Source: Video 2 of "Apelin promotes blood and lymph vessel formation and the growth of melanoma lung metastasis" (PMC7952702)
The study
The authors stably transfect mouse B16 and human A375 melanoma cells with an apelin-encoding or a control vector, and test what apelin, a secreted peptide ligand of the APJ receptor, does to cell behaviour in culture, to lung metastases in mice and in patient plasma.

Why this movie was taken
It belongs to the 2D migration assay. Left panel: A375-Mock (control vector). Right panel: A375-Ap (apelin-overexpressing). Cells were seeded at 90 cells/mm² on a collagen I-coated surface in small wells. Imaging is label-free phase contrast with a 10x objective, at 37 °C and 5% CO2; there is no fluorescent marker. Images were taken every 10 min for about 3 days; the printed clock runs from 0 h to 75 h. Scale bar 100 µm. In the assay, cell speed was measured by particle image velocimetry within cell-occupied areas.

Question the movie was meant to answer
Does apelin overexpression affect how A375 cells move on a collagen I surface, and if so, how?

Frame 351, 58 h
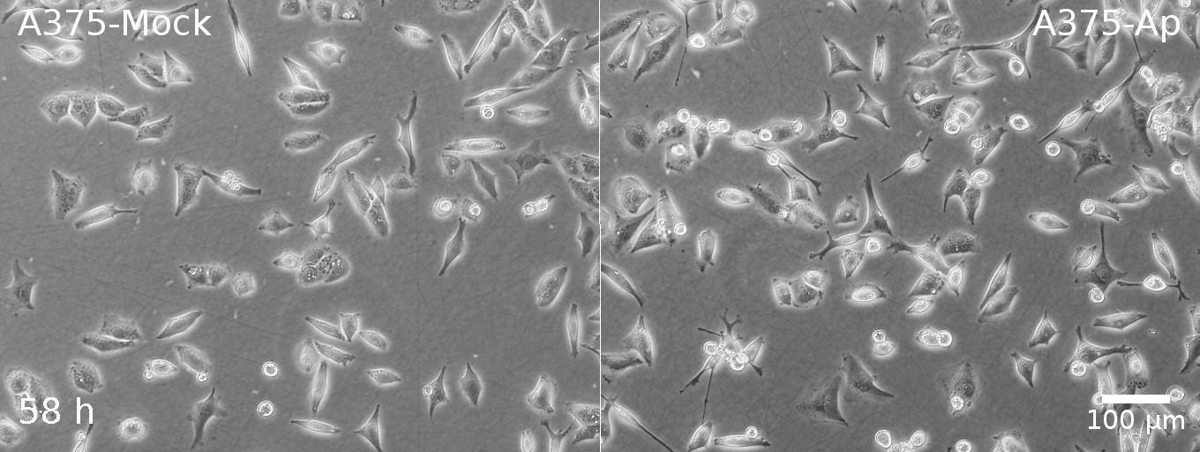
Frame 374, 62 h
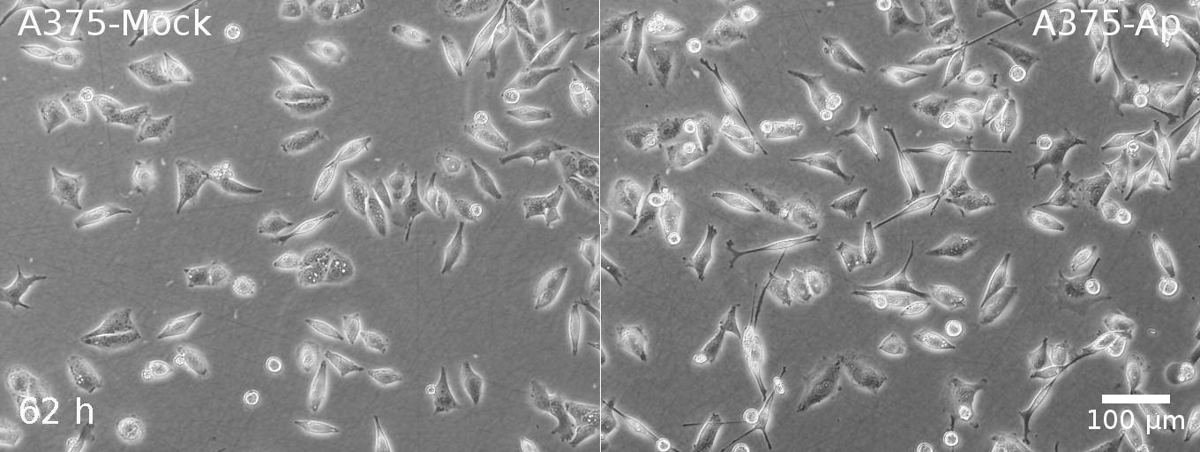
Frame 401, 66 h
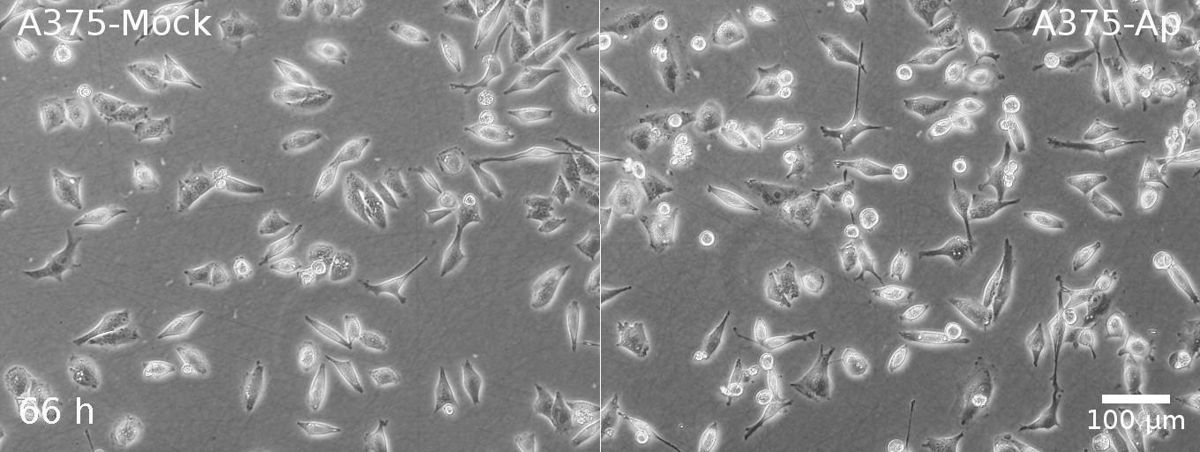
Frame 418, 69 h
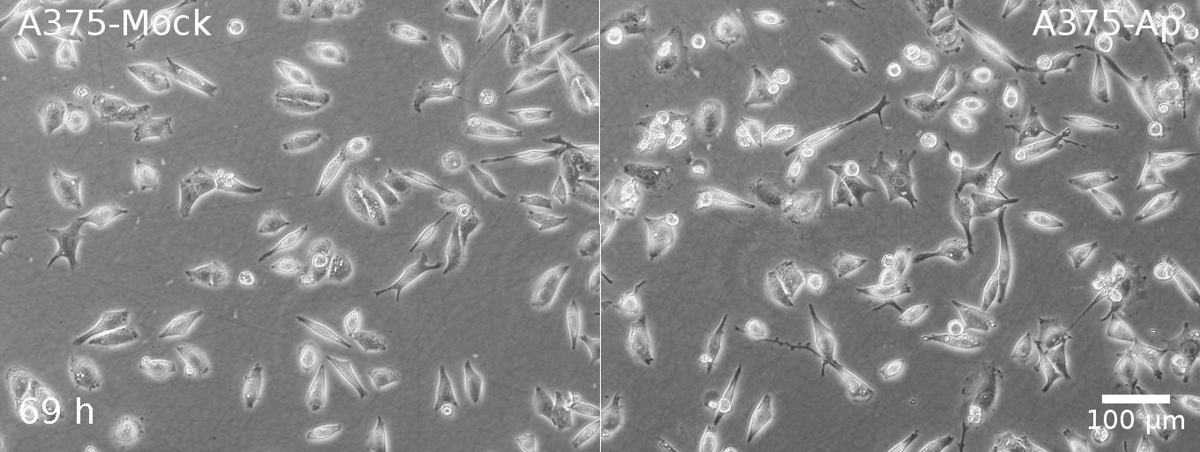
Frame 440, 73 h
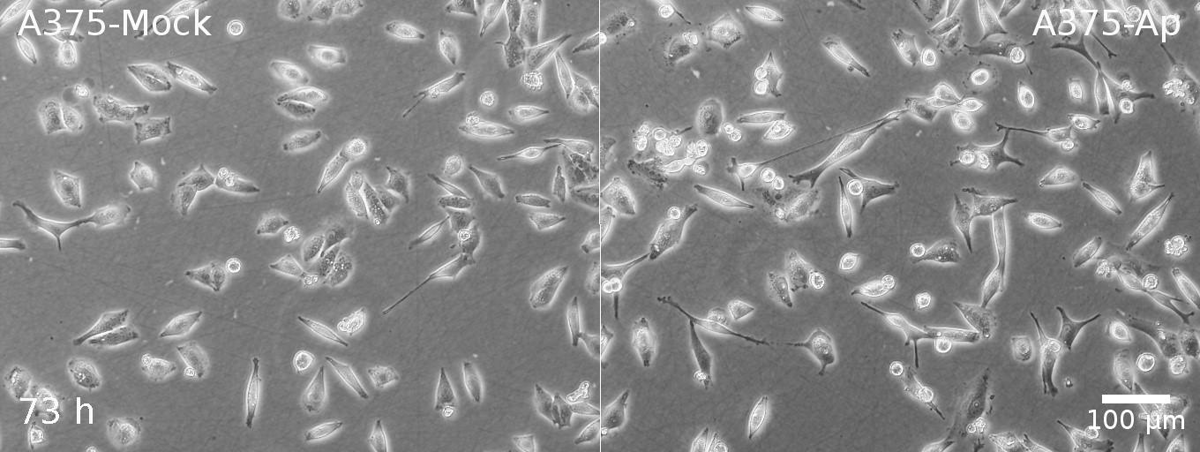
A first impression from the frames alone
A passenger sphere rides one dark carrier for hours, then seems to fragment while the pieces stay attached. Seen: a smooth sphere lies at the edge of a dark star-shaped Ap cell from about frame 351 to 378. At frame 391 a cluster of irregular bodies is on that cell, and at frames 401-418 a string of small spheres remains on what is probably the same cell, with round and grainy bodies still beside a similar cell at 430-443. Inference: the passenger probably died on its carrier and its fragments were held for hours, neither shed nor obviously taken up. That would link the notes' two passenger fates in one followed case and suggests sticky contact rather than random settling.

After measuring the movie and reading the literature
A dying cell bursts while riding its neighbour
One rounded melanoma cell was picked up by a crawling neighbour, burst about five hours later while attached and was carried on for seven more hours, but two other attached cells that burst parted from their neighbours within about one and a half hours.

No death, membrane or uptake marker exists in this movie, so cause and mechanism are untested. What is seen is one complete sequence in one A375-Ap cell.

A spindle cell rounds at frame 329 and stays a smooth sphere for about 9.4 h without dividing. A dark neighbour crawls to it; contact is at about frame 352-356, and the sphere shifts with the carrier from about frame 375. Between frames 385 and 386 it becomes a mass of blebs, its bright area rising from 214 to 311 and then 440 px. The mass contracts to one round body at frames 393-397, splits into three or four unequal bodies, and one swells and goes dim at frames 426-430. Apoptosis-like death with secondary necrosis is the best reading. An abnormal division is less likely, as no daughter is seen to spread up to frame 430.

The remains stay with the same carrier to frame 430, 7.2 h after the burst. From frame 375 the passenger moves 119 um net and the carrier 106 um, while a still neighbour moves at most 5 px. The steps correlate only moderately. After frame 430 two of the round bodies are other spheres that arrived later.

A further check narrowed the claim. Of three Ap bursts on a cell that I could follow, only this one was held for hours. One sphere touched a spindle at frame 416, burst at 418 and left at 423. Another parted from its neighbour by about frames 441-443. Long holding is therefore not the rule, and sticky contact is supported for this case only. Nor does bursting need a carrier: a Mock cell bursts alone at frame 192 and is gathered up much later. Long rounding usually does not mean death: 8 of 11 long-round Mock tracks spread again, so failed mitosis is only a possible cause.

Carrying itself is not special to apelin: two Mock cells move debris or dead-looking bodies, and Ap cells also carry intact spheres. Rates were not compared, because the automatic burst finder missed this known event. The other movies could not test it.

The paper's text passages, Figure 1, supplementary PDF and Supplementary Figure 2 do not report it. The nearest opened papers cover engulfment by non-immune cells and label-free melanoma apoptosis. What remains new is a single followed case of pick-up, burst and transport. Annexin V and a pH dye would decide its meaning.

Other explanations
1. Delayed blebbing or multipolar division. For: re-rounding to one sphere, then 2 and 3-4 bodies; in Mock 8 of 11 long-round tracks survived. Against: unequal bodies, dim ghost, no spreading to f430. 0.08.
2. Bodies come from another cell. Against: continuous at f385-386. 0.03. True for two of the round bodies after f430.
3. Loose settling or weak contact, kept together by chance. For: 2 of 3 bursts on a cell parted within about 1.5 h; modest step correlation. Against: about 110 um of shared path here, and a Mock debris sphere still for about 200 frames that moves along a cell once touched. 0.2.
4. Contact triggers the burst. For: one Ap sphere bursts 2 frames after contact (f416 to f418). Against: the focus sphere bursts about 30 frames after contact; a Mock cell bursts with no carrier (f192). 0.05.
5. Apelin effect. Mock cells also carry bodies (2 cells); no rates compared. 0.05.
6. Slow engulfment under way: needs a pH dye. 0.15.

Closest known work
Nearest opened: PMC6695441 (passages read): non-immune and cancer cells engulf dead cells of their own line. Same: ordinary neighbours interact with dead cells. Differs: counts full engulfment, not carrying on the surface.
PMC10563152 (passages read): label-free time-lapse of melanoma cells with T cells, using blebbing and apoptotic bodies as signs of death. Same: the burst. Differs: no carrier cell.
Abstracts only: PMC7408610, Tim-4 secures dead cells to phagocytes, so tethering before uptake is known; PMC12528690, remains left on the substrate; PMC5278668 and PMC9520339, death after long drug-induced mitotic arrest.
Left as new: one followed case in which an intact sphere is picked up, bursts on its carrier and is transported for hours. Searches at checks gave no direct match.

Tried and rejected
Automatic carrier segmentation lost the carrier; positions are hand-read. The automatic burst finder missed this very event, so it gives no rate, and the 3 Ap bursts are those met by eye, not a full census. A ring-asymmetry measure did not separate before from after the burst. The Laplacian texture measure did not rise at the burst either (15.6 to 11.9). Long-track counts (Ap 88, Mock 66) mix spheres with bright spindles. The stricter set of 21 Ap and 11 Mock tracks was followed by eye: the Ap set contains respread and dividing cells and cells lost from view, so only the clear Mock count (8 of 11 spread again) and named cases are used. Two Ap rows show bursts (the focus and x710,y227). Failed mitosis as a general cause was dropped after this.

